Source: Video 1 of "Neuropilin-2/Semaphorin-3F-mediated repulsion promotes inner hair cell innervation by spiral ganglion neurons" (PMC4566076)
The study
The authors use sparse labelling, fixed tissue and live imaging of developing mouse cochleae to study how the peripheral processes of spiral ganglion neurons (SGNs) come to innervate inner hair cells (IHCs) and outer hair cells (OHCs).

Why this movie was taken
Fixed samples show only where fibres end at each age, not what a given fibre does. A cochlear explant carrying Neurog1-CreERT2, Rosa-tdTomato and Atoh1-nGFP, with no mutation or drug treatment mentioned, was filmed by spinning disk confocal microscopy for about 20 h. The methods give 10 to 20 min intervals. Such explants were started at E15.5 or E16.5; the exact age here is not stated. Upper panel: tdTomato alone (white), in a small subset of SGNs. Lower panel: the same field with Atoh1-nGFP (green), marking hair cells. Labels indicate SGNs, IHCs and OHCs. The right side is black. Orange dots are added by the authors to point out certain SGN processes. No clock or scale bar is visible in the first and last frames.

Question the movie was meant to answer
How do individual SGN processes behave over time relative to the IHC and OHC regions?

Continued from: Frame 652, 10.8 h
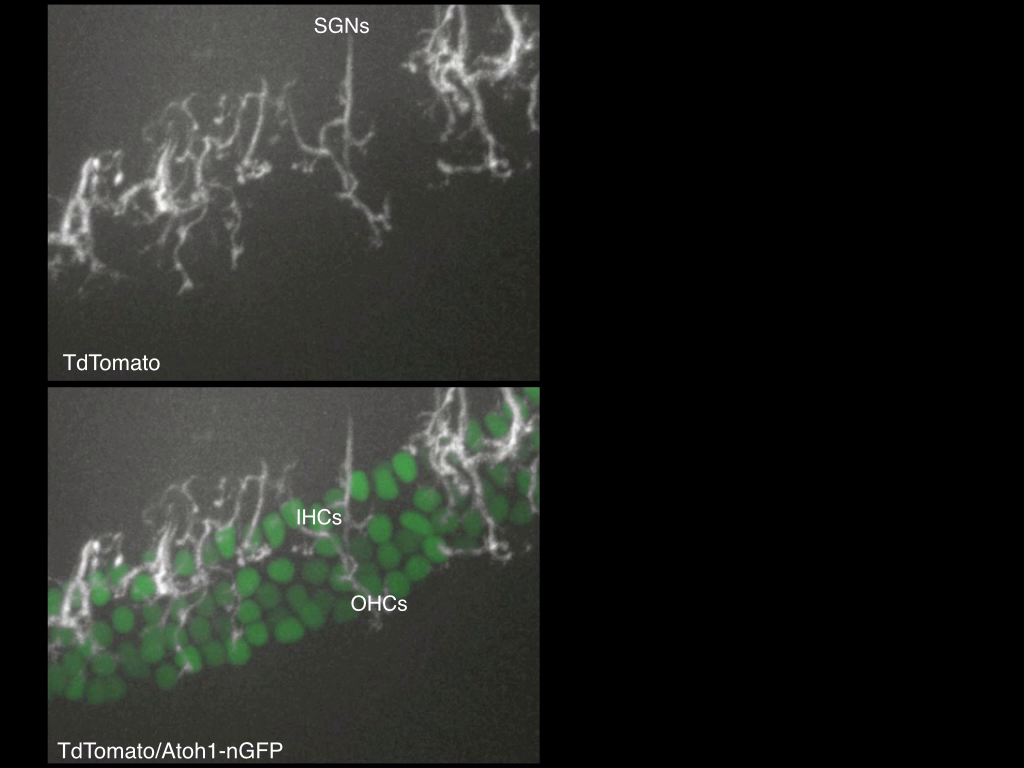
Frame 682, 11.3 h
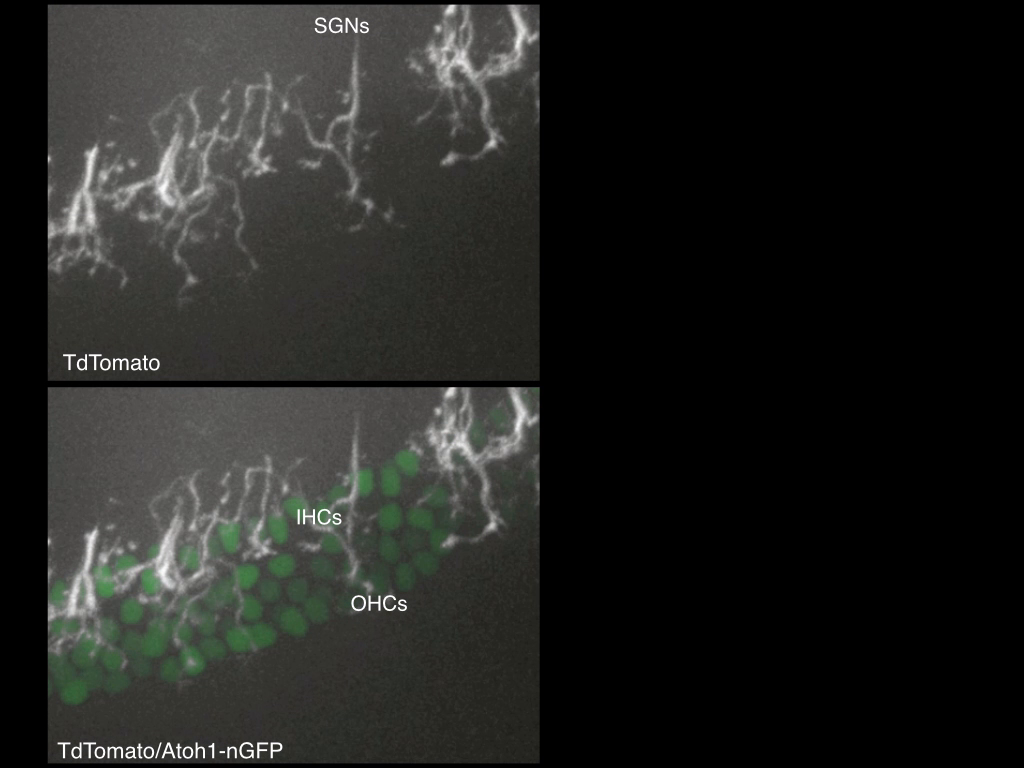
The SGN processes that remain in OHC territory exchange branches at their tips rather than withdraw as whole fibres. The thick fibre keeps favouring the arm pointing toward the middle fibre: the arm first thins, leaving a bright bead at its end, then becomes a stout, continuous branch along the outer OHC edge. The opposite arm is reduced to a short spur. This supports the earlier idea of branch competition, with microtubules probably filling the surviving arm, but it does not show that the arm has made a lasting contact.

The middle fibre straightens and extends an outward branch, then ends in a beaded fork somewhat closer to the IHCs than before. Its side branch just past the IHCs also fades. This could be the start of retraction, but neighbouring Atoh1-nGFP nuclei dim in the last step, so focus may exaggerate it.

On the left, two thin processes still reach the outer OHCs. Near where the leftmost marked process withdrew, only a fine twig reaches among the inner OHCs, so that withdrawal has mostly held.

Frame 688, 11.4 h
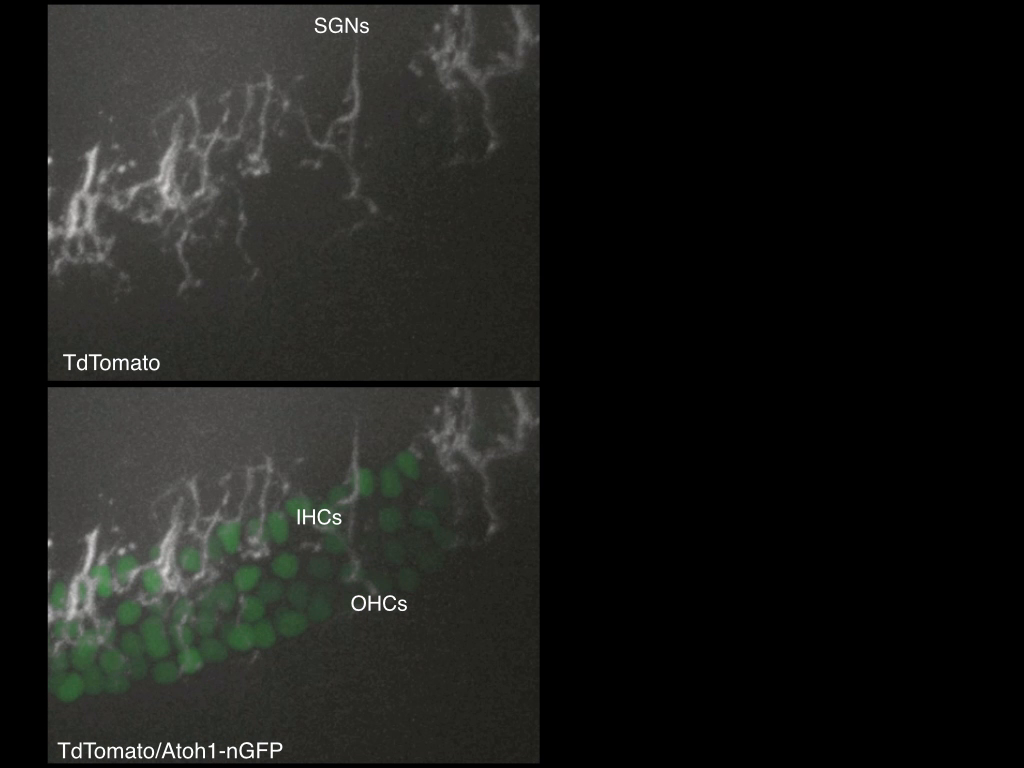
The SGN processes probably remodelled only modestly in this single step, and none has clearly withdrawn to the IHCs. The thick fibre's arm along the outer OHC edge fades to a faint trace. However, its parent shaft and the neighbouring Atoh1-nGFP nuclei dim in the same step, so that end of the row has probably slipped out of focus, as it did before, and this is not evidence of retraction. The middle fibre keeps its shaft and reaches the same depth, but its beaded fork simplifies to one main tip and a faint twig; focus may account for part of that.

Further left, the hair cell nuclei stay fairly bright, so changes there are more credible. One long process among the OHCs thins into a broken, beaded line while its tip stays near the outermost row, and its neighbour persists. An ending beside the IHCs turns from spiky to a knot of rounded beads. Such thinning could precede retraction, but earlier fades here reversed.

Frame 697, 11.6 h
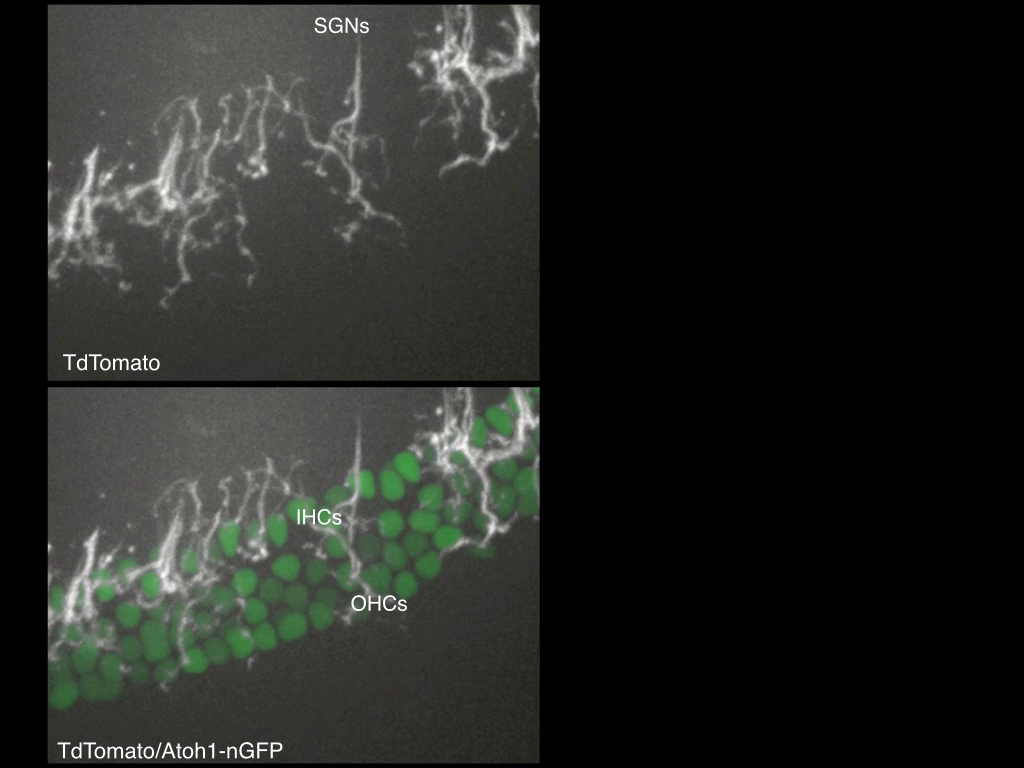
The SGN processes still hold their positions among the OHCs, and the fading in the last step did not lead to withdrawal. The thick fibre's arm toward the middle fibre reappears as a stout, continuous branch along the outer OHC edge, in the same single step as the neighbouring Atoh1-nGFP nuclei brighten. This confirms focus loss and suggests the arm has outlasted several samples, although that does not show a synapse.

The middle fibre also weakens the earlier hint that it was starting to retract: it now forks into a long thin branch and a beaded ending near the outermost OHCs, with fine side twigs nearer the IHCs. Better focus may reveal some of these.

On the left, where the nuclei changed less, growth is more credible. The process that had thinned into beads is continuous again, and its tip bends just past the outermost row. Beading here therefore did not commit the fibre to retraction; its growth cone probably resumed advancing.

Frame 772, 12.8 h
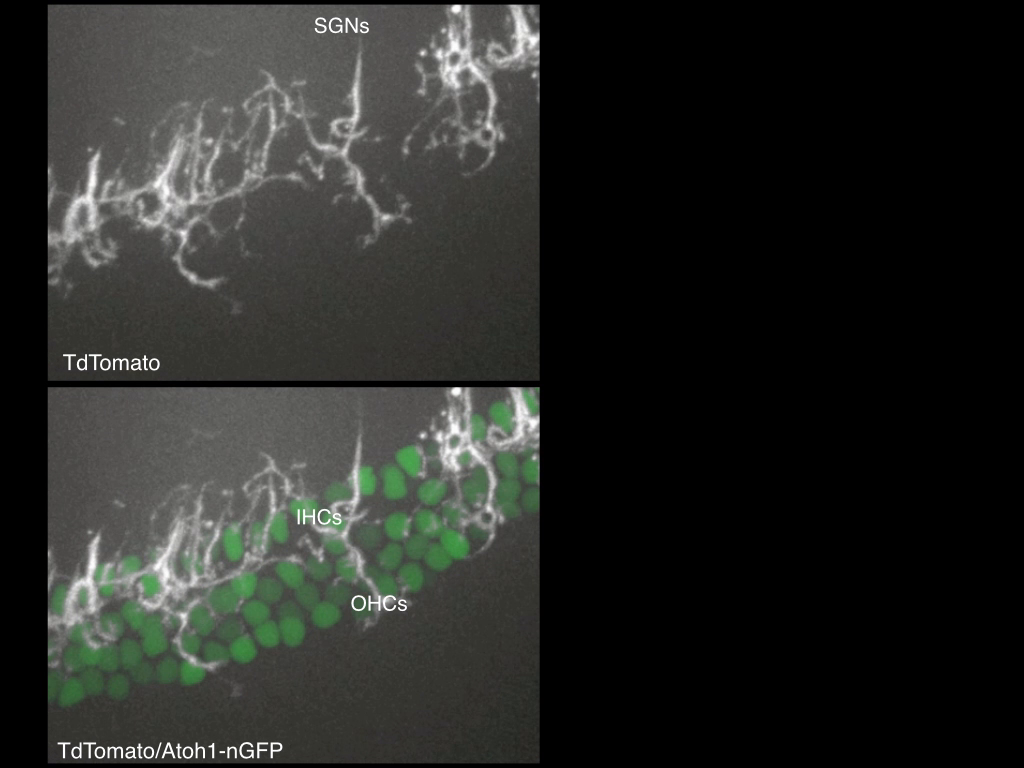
The SGN processes are now turning along the rows of hair cells, and over about 3.3 h of tissue time they add and lose long branches. The clearest growth comes from the dense endings on the left. A new branch follows, and then passes, the base of the second marked process, running between the IHCs and OHCs toward the middle fibre. It advances about three OHC nuclear widths in 2 h and then holds its length. Pillar cells may provide its path.

That marked process is probably withdrawing. It reaches about the outermost row at first, then shortens into a faint, broken trace among the OHCs, while nearby Atoh1-nGFP nuclei stay visible. The long left process beside it instead keeps reaching past the outermost OHCs, then bends sharply along them. As these two earlier seemed to leave one fork, a neuron may drop one branch and keep another.

Beside the thick fibre, the ending that carried the short marked branch sends several fine branches through the OHCs toward the outer edge. The thick fibre's edge arm thins to a short curved tail and a small loop forms on its shaft, so that arm's earlier persistence was not lasting stability. The middle fibre reshapes its fork but keeps its depth.

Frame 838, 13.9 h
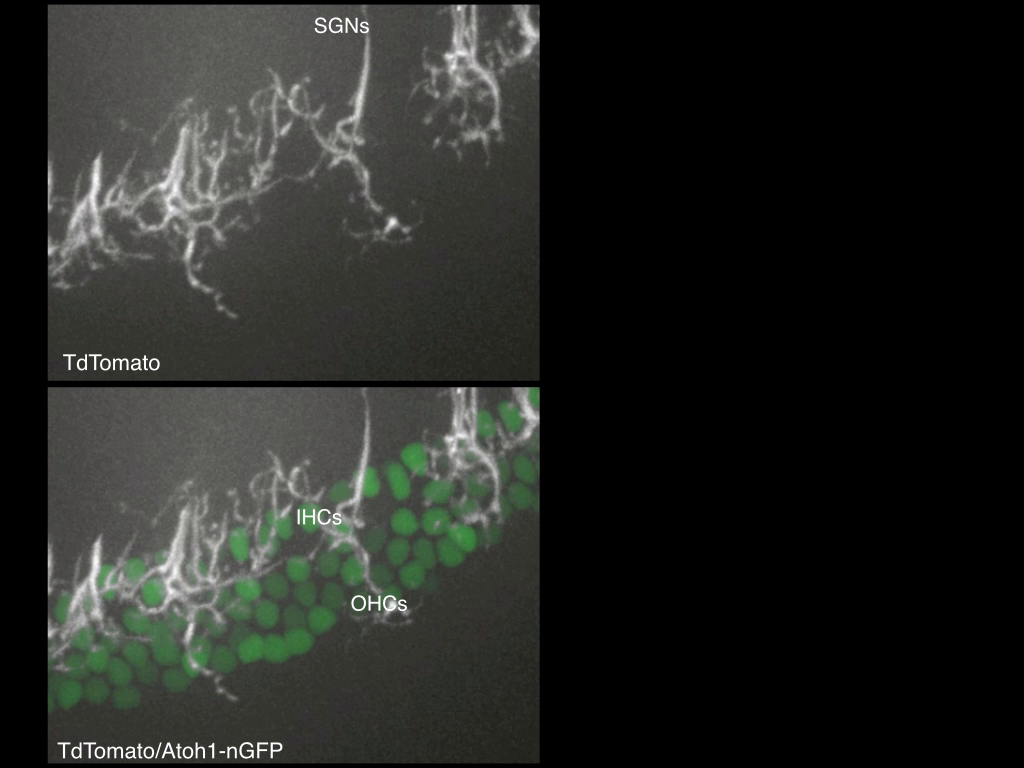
The SGN processes still turn over their tips faster than their shafts, but the second marked process has now probably lost its hold among the OHCs over about 3 h of tissue time. Its faint, beaded trace flickers, shortens to the inner OHCs and then disappears while nearby Atoh1-nGFP nuclei stay visible, leaving only shorter branches nearer the IHCs. Focus alone explains that poorly, although earlier losses reversed.

The long left process turns from its bend along the outermost OHCs to a thinner, beaded tip pointing past them, so that turn was not a commitment. The middle fibre first gathers its fork into a compact, bright tip, then late in the interval sends fine twigs both ways along the OHC edge. Its growth cone probably paused and consolidated before new actin-driven branching. Its loop beside the IHCs also opens out.

The branch between the IHCs and OHCs now seems to meet the middle fibre, but overlap cannot show contact. The thick fibre loses its curved tail and ends in short twigs among the OHCs, while the fine branches beside it also shorten.

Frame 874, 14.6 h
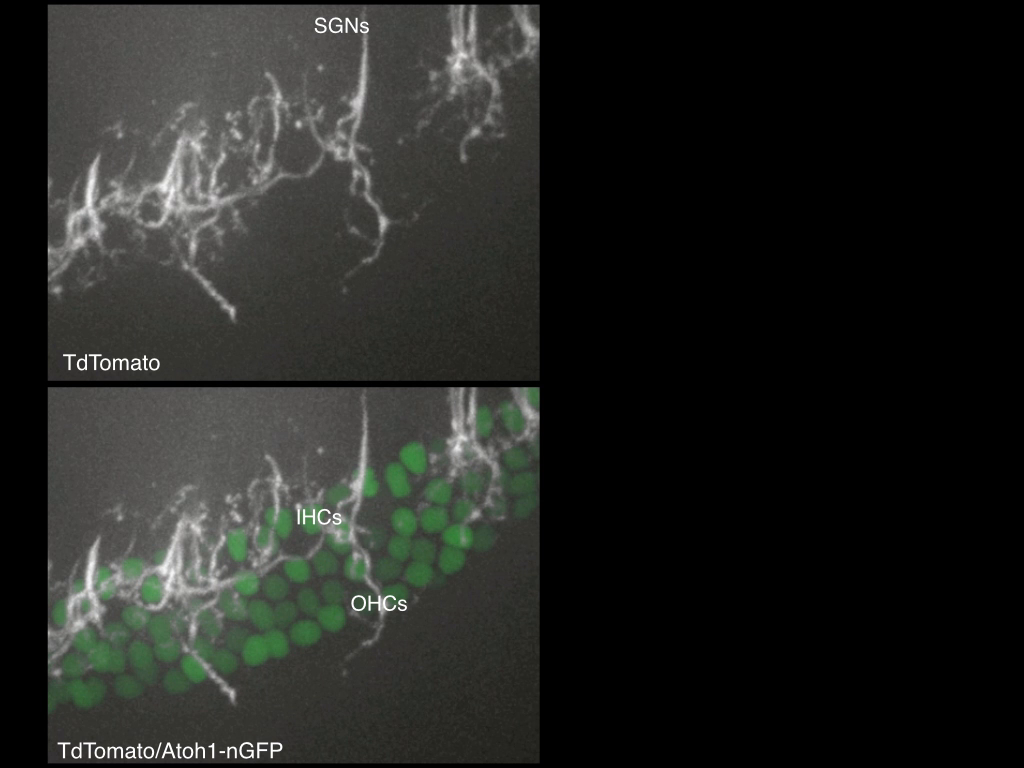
The SGN processes are still advancing, now past the outermost OHCs, while branches beside the IHCs break down. The middle fibre gives up its compact tip and most of its twigs, then sends one thin branch beyond the OHCs that curves back along the row toward the left process, leaving a faint beaded end. A second strand appears around a nearby hair cell nucleus, though a contact cannot be resolved. The left process straightens early from a beaded, bent tip into a stout shaft and then holds, as if microtubules had filled it.

The branch between the IHCs and OHCs becomes thicker and continuous, so its path is being consolidated. Meanwhile, the loop on the neural side of the IHCs breaks into bright beads that then thin out. Nearby IHC nuclei stay visible, so this is probably local pruning or fragmentation, although imaging stress is possible.

The thick fibre narrows to one hooked tip among the OHCs. The fine branches beside it, from the ending that once carried the short marked branch, fade to traces. Nuclei there keep nearly all their brightness, so this is probably a second withdrawal by that ending after its regrowth.

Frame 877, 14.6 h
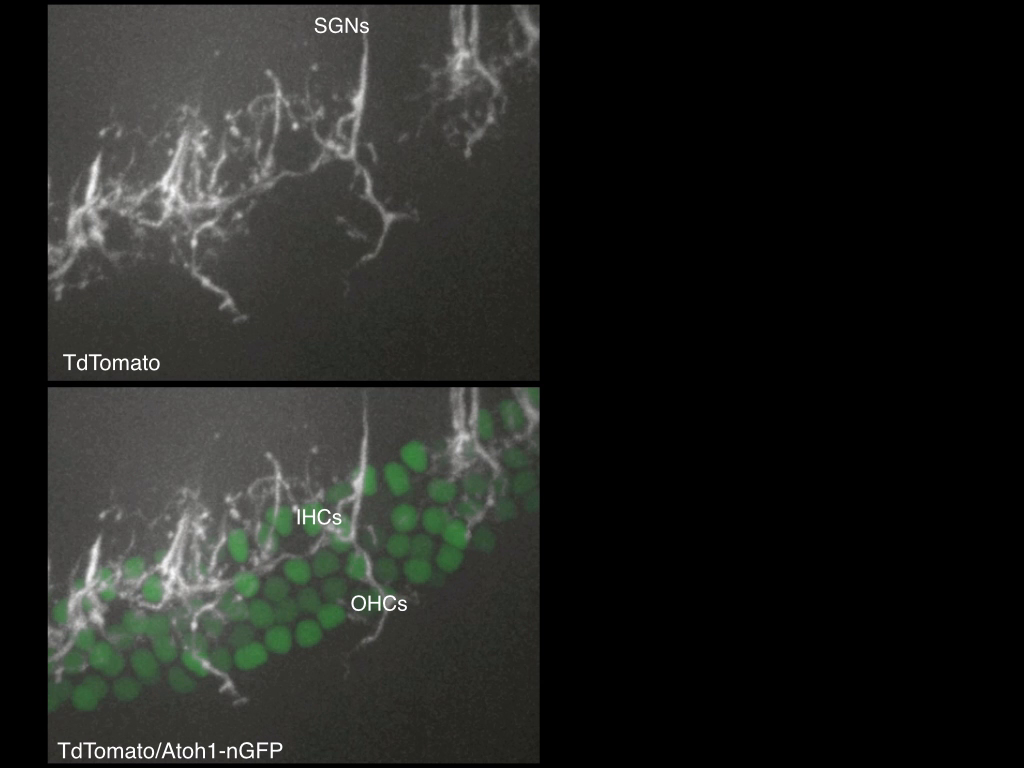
The SGN processes keep their reach to and beyond the outermost OHCs, but their distal ends are reshaped within this single step. The left process changes from a straight, stout shaft into a thinner, kinked and beaded one with a small forked tip beyond the OHCs. The earlier idea that microtubules had filled and stabilised it now looks too strong: its stout form was temporary, and its growth cone is probably branching again.

The middle fibre keeps its curved extension past the OHCs, with the end still faint. The strand around the nearby hair cell nucleus is gone, while a small spray of twigs appears at the outer OHC edge and a short, apparently separate strand appears just past the IHCs. Nearby Atoh1-nGFP nuclei remain visible, favouring real twig turnover, although a slight focus change could hide connections.

The branch between the IHCs and OHCs persists but looks thinner, so its consolidation is not settled. No marked long fibre withdraws.

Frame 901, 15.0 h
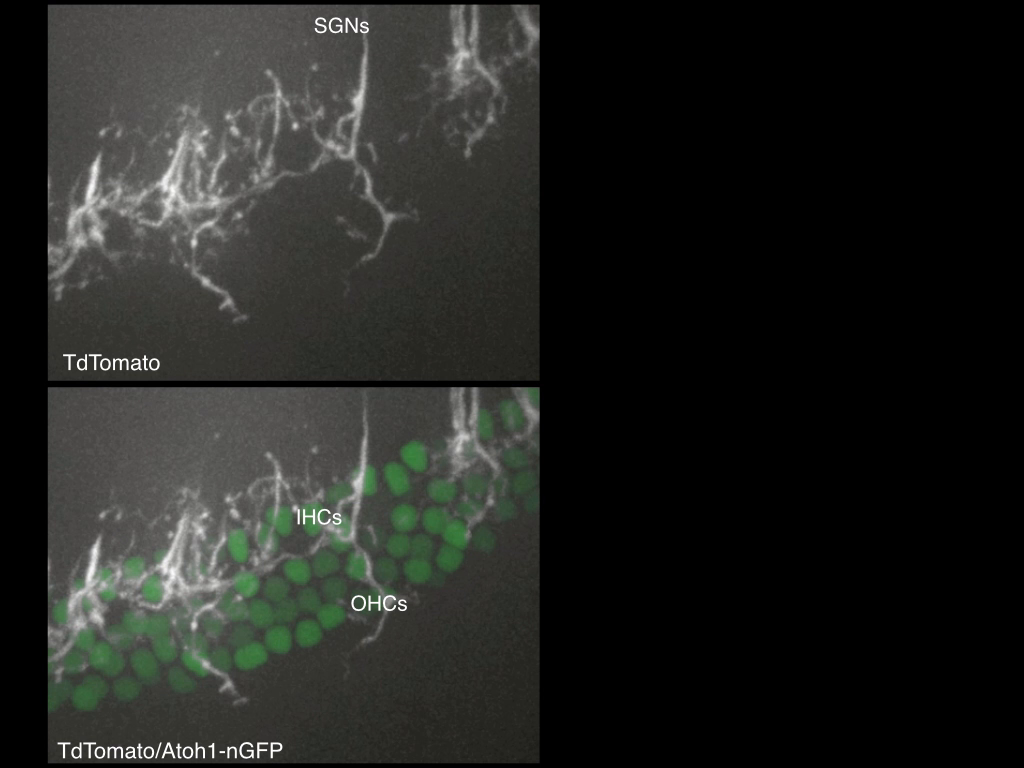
The SGN processes and hair cells show no change here. The small forked tip of the left process beyond the OHCs, the faint curved end of the middle fibre and its spray of twigs at the outer OHC edge all keep the same form, and every Atoh1-nGFP nucleus stays in place. These tips have been remodelling within single 20 min samples, so such complete stillness probably means that the authors are holding one time point again, as they did at the start. It is not evidence that the growth cones have stopped or found stable partners.

The held moment is still informative: two SGN processes extend past the outermost OHCs, while a branch runs between the IHCs and OHCs. Whether these deep processes later withdraw to the IHCs remains open until the sequence resumes.

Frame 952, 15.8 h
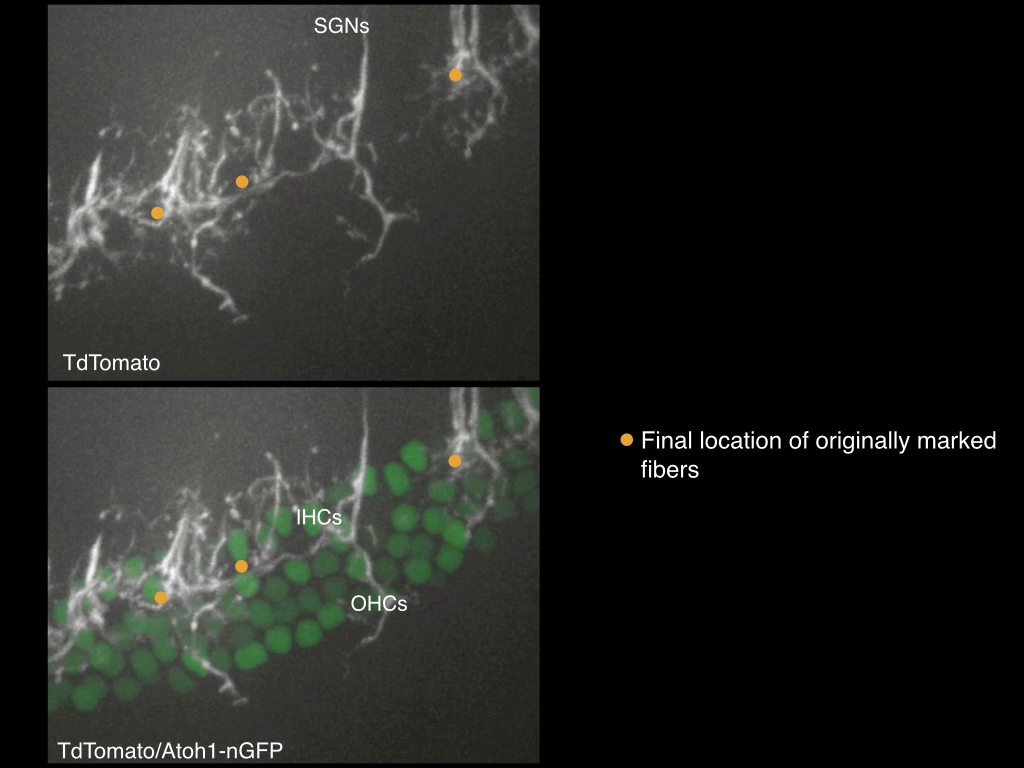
The SGN processes and hair cells are unchanged because the end point is still being held, but the authors now mark where the three originally marked fibres finished: all beside the IHCs or just past them, none deep among the OHCs. This agrees with what could be followed. The leftmost marked process shortened around 8.1 h and was gone from the OHCs by about 10.1 h, the second faded out of them by about 13.6 h, and the branch beside the thick fibre left, regrew and left again by 14.6 h. The crowded left endings still limit certainty about identity. Such overshoot and return is expected of future type I neurons.

The withdrawal is selective, since the left process and middle fibre still reach past the outermost OHCs. The left process once seemed to share a fork with the second marked fibre, so selection may act on single branches as well as whole neurons. In other work, some type I fibres branch to both IHCs and OHCs and leave the OHCs only between P3 and P6 (PMC3545844), so these withdrawals come much earlier. Semaphorin-3F acting through neuropilin-2 is a candidate repellent known from other experiments, but it is not tested here. The remaining deep fibres could be type II or late-correcting type I.

